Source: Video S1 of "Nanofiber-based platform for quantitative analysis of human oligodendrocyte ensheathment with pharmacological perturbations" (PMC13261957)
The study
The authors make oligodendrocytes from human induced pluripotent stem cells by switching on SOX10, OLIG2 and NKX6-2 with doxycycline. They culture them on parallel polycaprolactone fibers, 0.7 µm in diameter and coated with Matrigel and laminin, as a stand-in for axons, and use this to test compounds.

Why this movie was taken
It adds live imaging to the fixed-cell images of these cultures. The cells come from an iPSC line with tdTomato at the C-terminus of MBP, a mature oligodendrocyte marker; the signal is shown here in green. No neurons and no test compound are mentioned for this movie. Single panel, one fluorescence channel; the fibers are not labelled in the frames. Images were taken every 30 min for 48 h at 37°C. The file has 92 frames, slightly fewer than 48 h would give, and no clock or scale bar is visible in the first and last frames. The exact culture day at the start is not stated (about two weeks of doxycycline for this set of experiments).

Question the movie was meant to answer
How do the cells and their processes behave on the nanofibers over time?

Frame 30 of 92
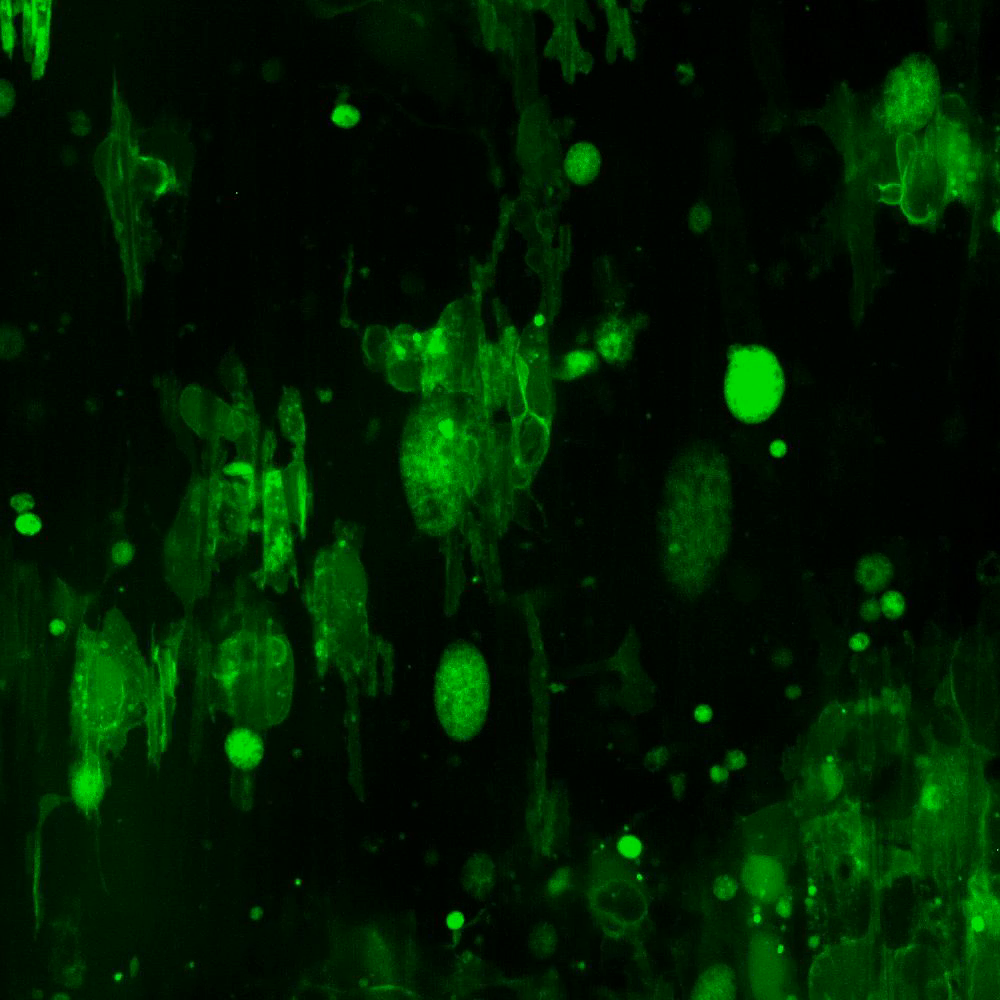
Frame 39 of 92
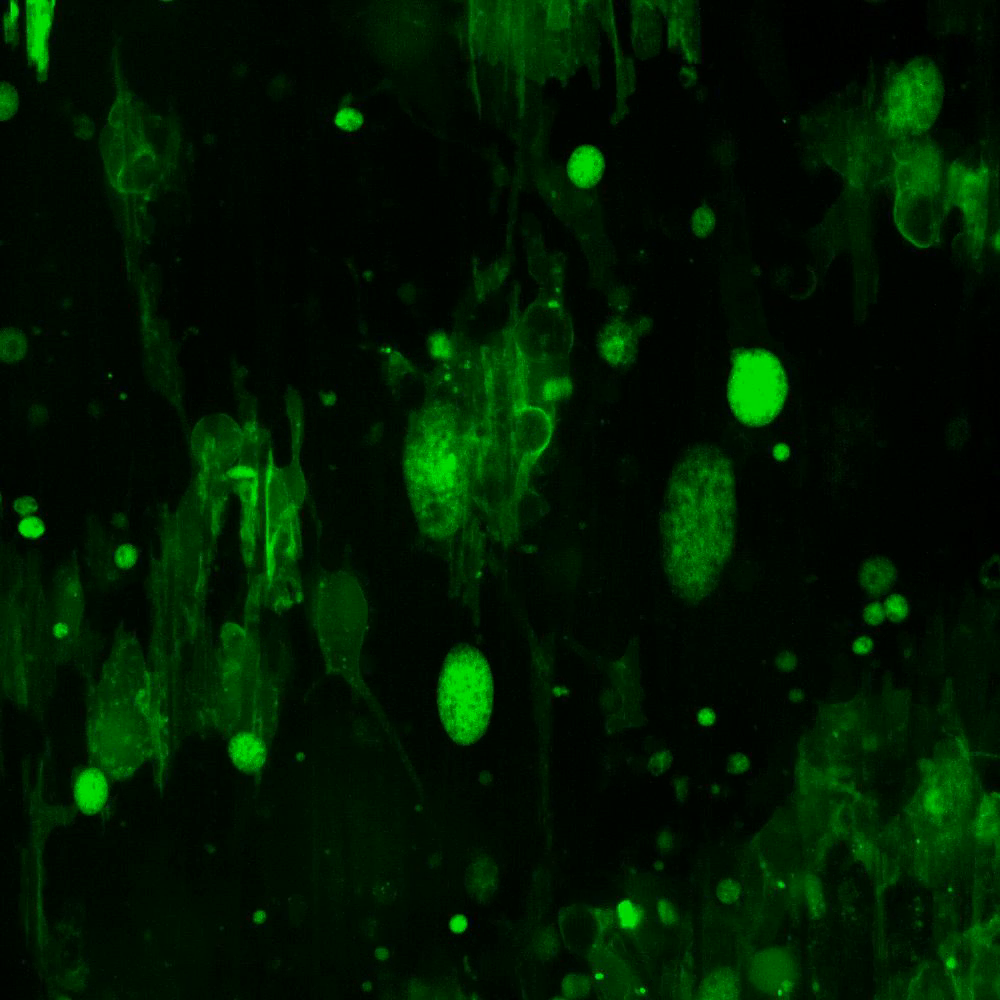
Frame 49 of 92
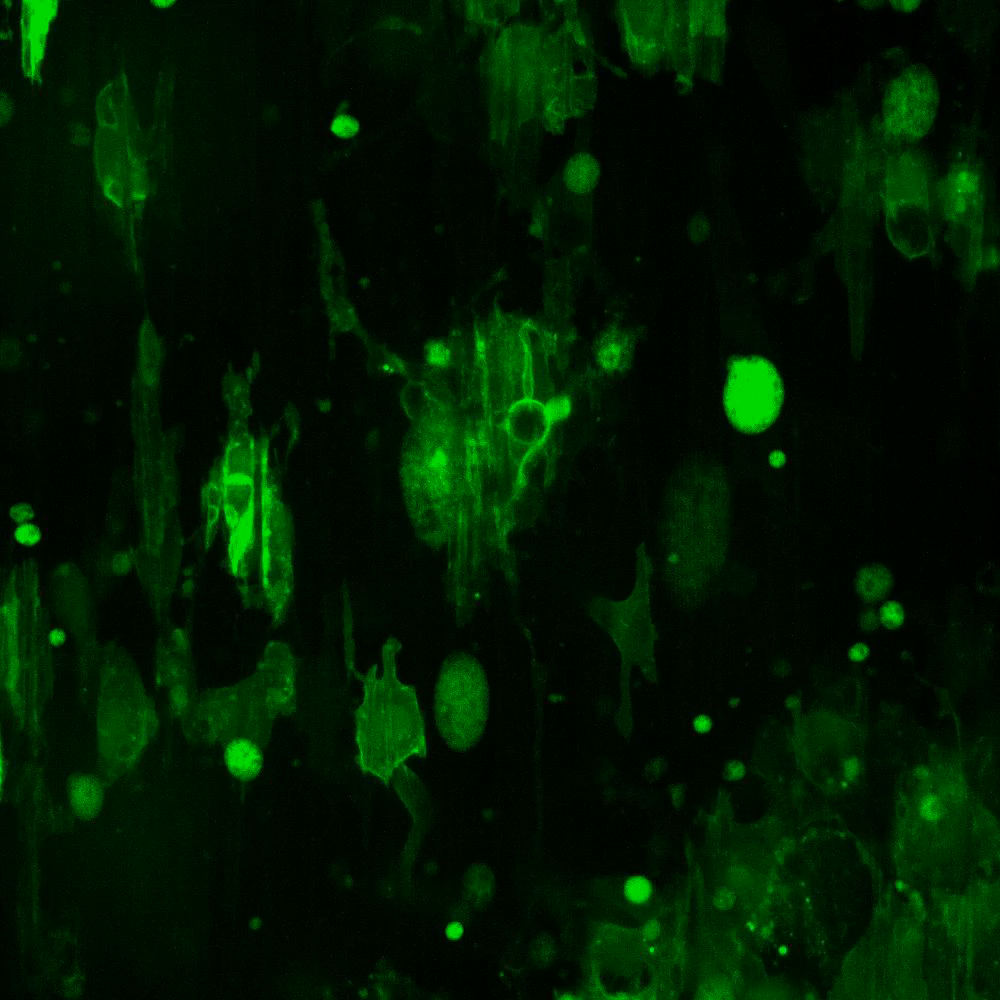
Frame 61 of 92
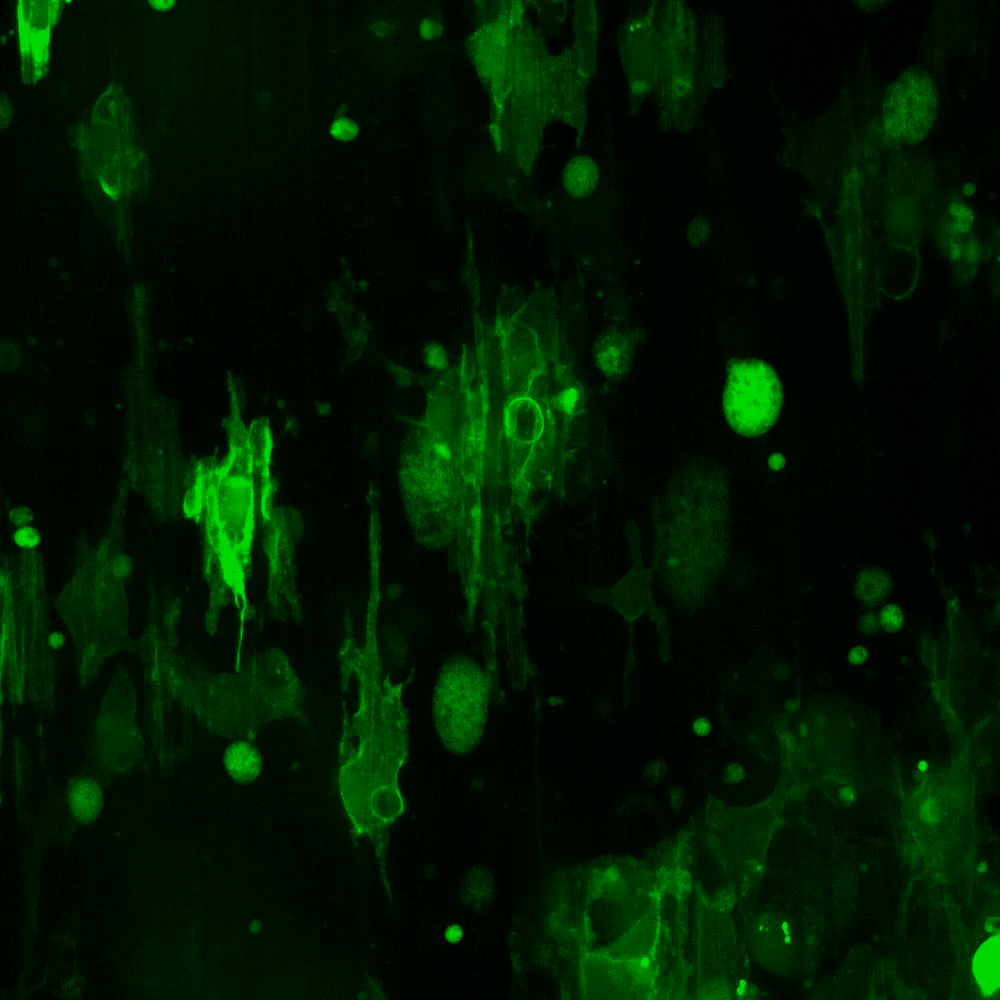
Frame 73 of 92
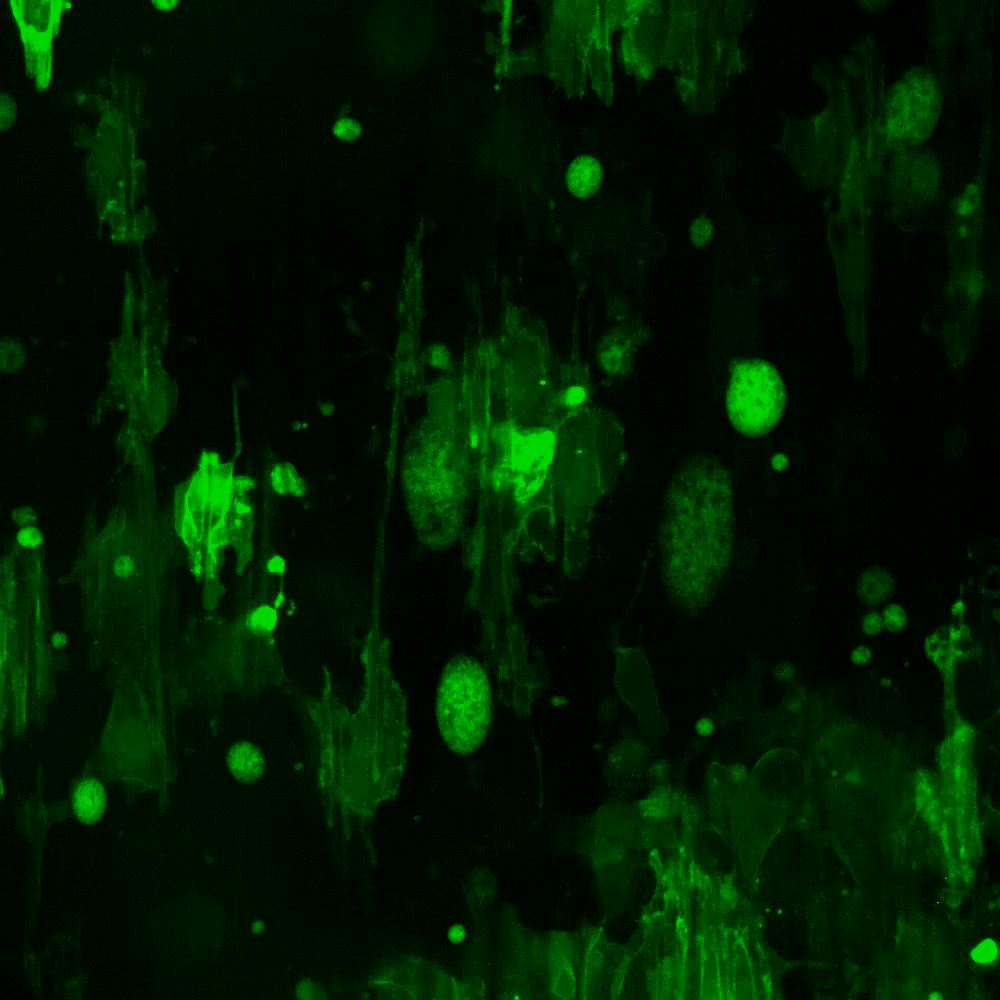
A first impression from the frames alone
One fixed line bounds the brightest left cell for about 30 h, even after the neighbour on its far side is gone. Seen: a thin dark line flanked by bright membrane runs along the fiber axis from about frame 27 to 50. It later forms a sharp step between the very bright cell and the dim strip beside it (58 to 68). After that strip fragments (71 to 73), the bright cell still ends in a nearly straight edge at about the same place (79 and 84). It then spreads the other way, toward the side vacated by the sheet (86 to 92). By eye the line keeps its distance from the nearest oval. Inference: one fiber, or a gap between fibers, may act as a territorial border. The dark core with bright sides could be membrane lying on both sides of a fiber or partly around it, but this single-channel movie cannot separate these. It also qualifies my summary: the cell entered one vacated space, not the other.

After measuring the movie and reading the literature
Cell edge repeatedly stops at one fixed line
In one movie, the edge of one bright human oligodendrocyte lay mostly along a fixed straight line, probably a plastic fiber, in 18 of 21 time points beside a neighbour but in only 6 of 15 after that neighbour broke up, while the same cell spread across a second, parallel line.

Oligodendrocytes on parallel fibers must behave sideways as well as lengthways: spread over the next fiber, or stop at it. The first reader saw one bright cell whose right margin seemed to stay on one line even after its neighbour was lost. Two tests would be decisive, and neither can be run here: fibers are not labelled, and there is only one such cell, in the paper's only movie.

The line itself is real. After registration on two immobile ovals (agreement SD 0.44 px), it stays at x~258; in raw frames it follows the ovals with slope 1.00 and residual 1.06 px. It belongs to the substrate. With the neighbour present, most of the margin lies at it in 18 of 21 frames (51-71).

The claim weakens once the strip brightens and breaks up at 71-73. Most of the margin is then at the line in only 6 of 15 frames (72-86) and in 0 of the last 6. The cell withdraws, returns to the line at 78-79 and 82-85, and leaves. While it moves, its commonest edge position is still the old 4-px bin (65 of 165 row-bands), with none in the next 12 px. Signal further out is, by eye, remnants and debris, but a dim lobe does overhang the line at 83-86. So the line is a preferred stop, not a fixed border, and the drop from 18/21 to 6/15 leaves room for a role of the neighbour.

Fibers are not general borders for this cell: it lies across a second line in 94% of row-frames, and its outer left edge does not gather there (10 of 457). A field-wide comparison was weak, and a second one was biased by its method; neither is used.

That the line is a fiber is inferred. It is parallel to the fibers, and Fig 3C shows labelled fibers along straight MBP sheet sides, but it is about 1.6 µm wide, so a fiber pair or a gap is possible. Its core is brighter with membrane on both sides (0.32) than on one (0.05-0.10; small samples). Some membrane may lie there, or focus may differ; wrapping is untested.

The paper shows this field in Fig 3E without remark on this margin. Fibroblasts on parallel fibers are known to stay on one fiber or bridge to the next (PMC12300551). What remains new is one example in one oligodendrocyte, including return to the line after neighbour loss. It is a modest, probably ordinary case of contact guidance.

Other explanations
Percentages are for the main cause; they are my judgement.
1) Neighbour contact, with the line only the contact gap: 15%. For: pinning falls from 18/21 to 6/15 frames when the strip is lost. Against: the edge returned to the same place in frames 78-79 and 82-85 with no sheet seen beyond; debris, faint strands (73-74) or unlabelled cells could remain.
2) Gap or poor coating instead of a fiber: 15%. For: the line is wider than 0.7 µm and mostly dark. Against: neighbour membrane lay along its far side for 20+ h. A fiber that excludes membrane looks the same here.
3) Chance or cell state: a withdrawing cell that simply did not advance that way: 15%. For: one cell, about 7 h, edge often short of the line, final retreat. Against: return to one 4-px place and an empty 255-266 interval.
4) Drift, display or focus making the line: under 1%; excluded by registration. Focus may still affect the core signal.
A separate question is whether the strip was another cell or part of the same cell. Different brightness and one-sided break-up at 71-73 favour another cell; frames 27-50 do not decide it.

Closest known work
Nearest: PMC12300551 (opened, passages): live fibroblasts on parallel electrospun fibers either stay on a single fiber or bridge to the next when spacing is below 30 µm, and sometimes probe and retract. Same: fibers hold some cells laterally and are bridged by others. Left as new: only that one human MBP-positive oligodendrocyte sheet returned to one fixed line after its neighbour was lost, while lying across a second line.
PMC9443471 (opened, passages): myoblasts on two suspended fibers take parallel-cuboidal shapes, i.e. sides set by fibers. No neighbour, few fibers.
PMC10198724 (opened, passages): zebrafish oligodendrocytes repeatedly ensheath the same axonal domain. Similar return to one place; there wrapping is seen, here it is not.
PMC10497540 (opened, passages): protrusion edges coil around fibers; a possible mechanism, untested here.
PMC6435748 (opened, passages) and PMC8364977 (opened, passages): oligodendrocytes on nanofibers, sheath counting and tension; no lateral edge tracking in the passages read.
PMC8766310 (abstract only): OPC tiling by contact-mediated repulsion, the neighbour rival.

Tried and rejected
1) Registration on small debris and a dim oval gave false matches; only two large ovals were kept.
2) Edge threshold at 0.3 of plateau jumped to the neighbour strip before frame 67; 0.4-0.5 and steepest gradients used.
3) Field-wide, 23 line segments against other columns: one-sided 0.26 vs 0.19, left/right correlation 0.38 vs 0.48; small and not independent.
4) One-sided edges near the 19 line segments elsewhere: 179 within 6 px, against 64-143 at eight shifted positions. Not used as support: a dark line can itself score as an edge in this test, segments of one line are counted repeatedly, and lines are found only where cells lie.
5) Following the line above and below the cell gave small dips near that x but nothing decisive.
6) Rejected: continuous bounding to frame 89, and my earlier wording that the sheet was held for about seven hours.

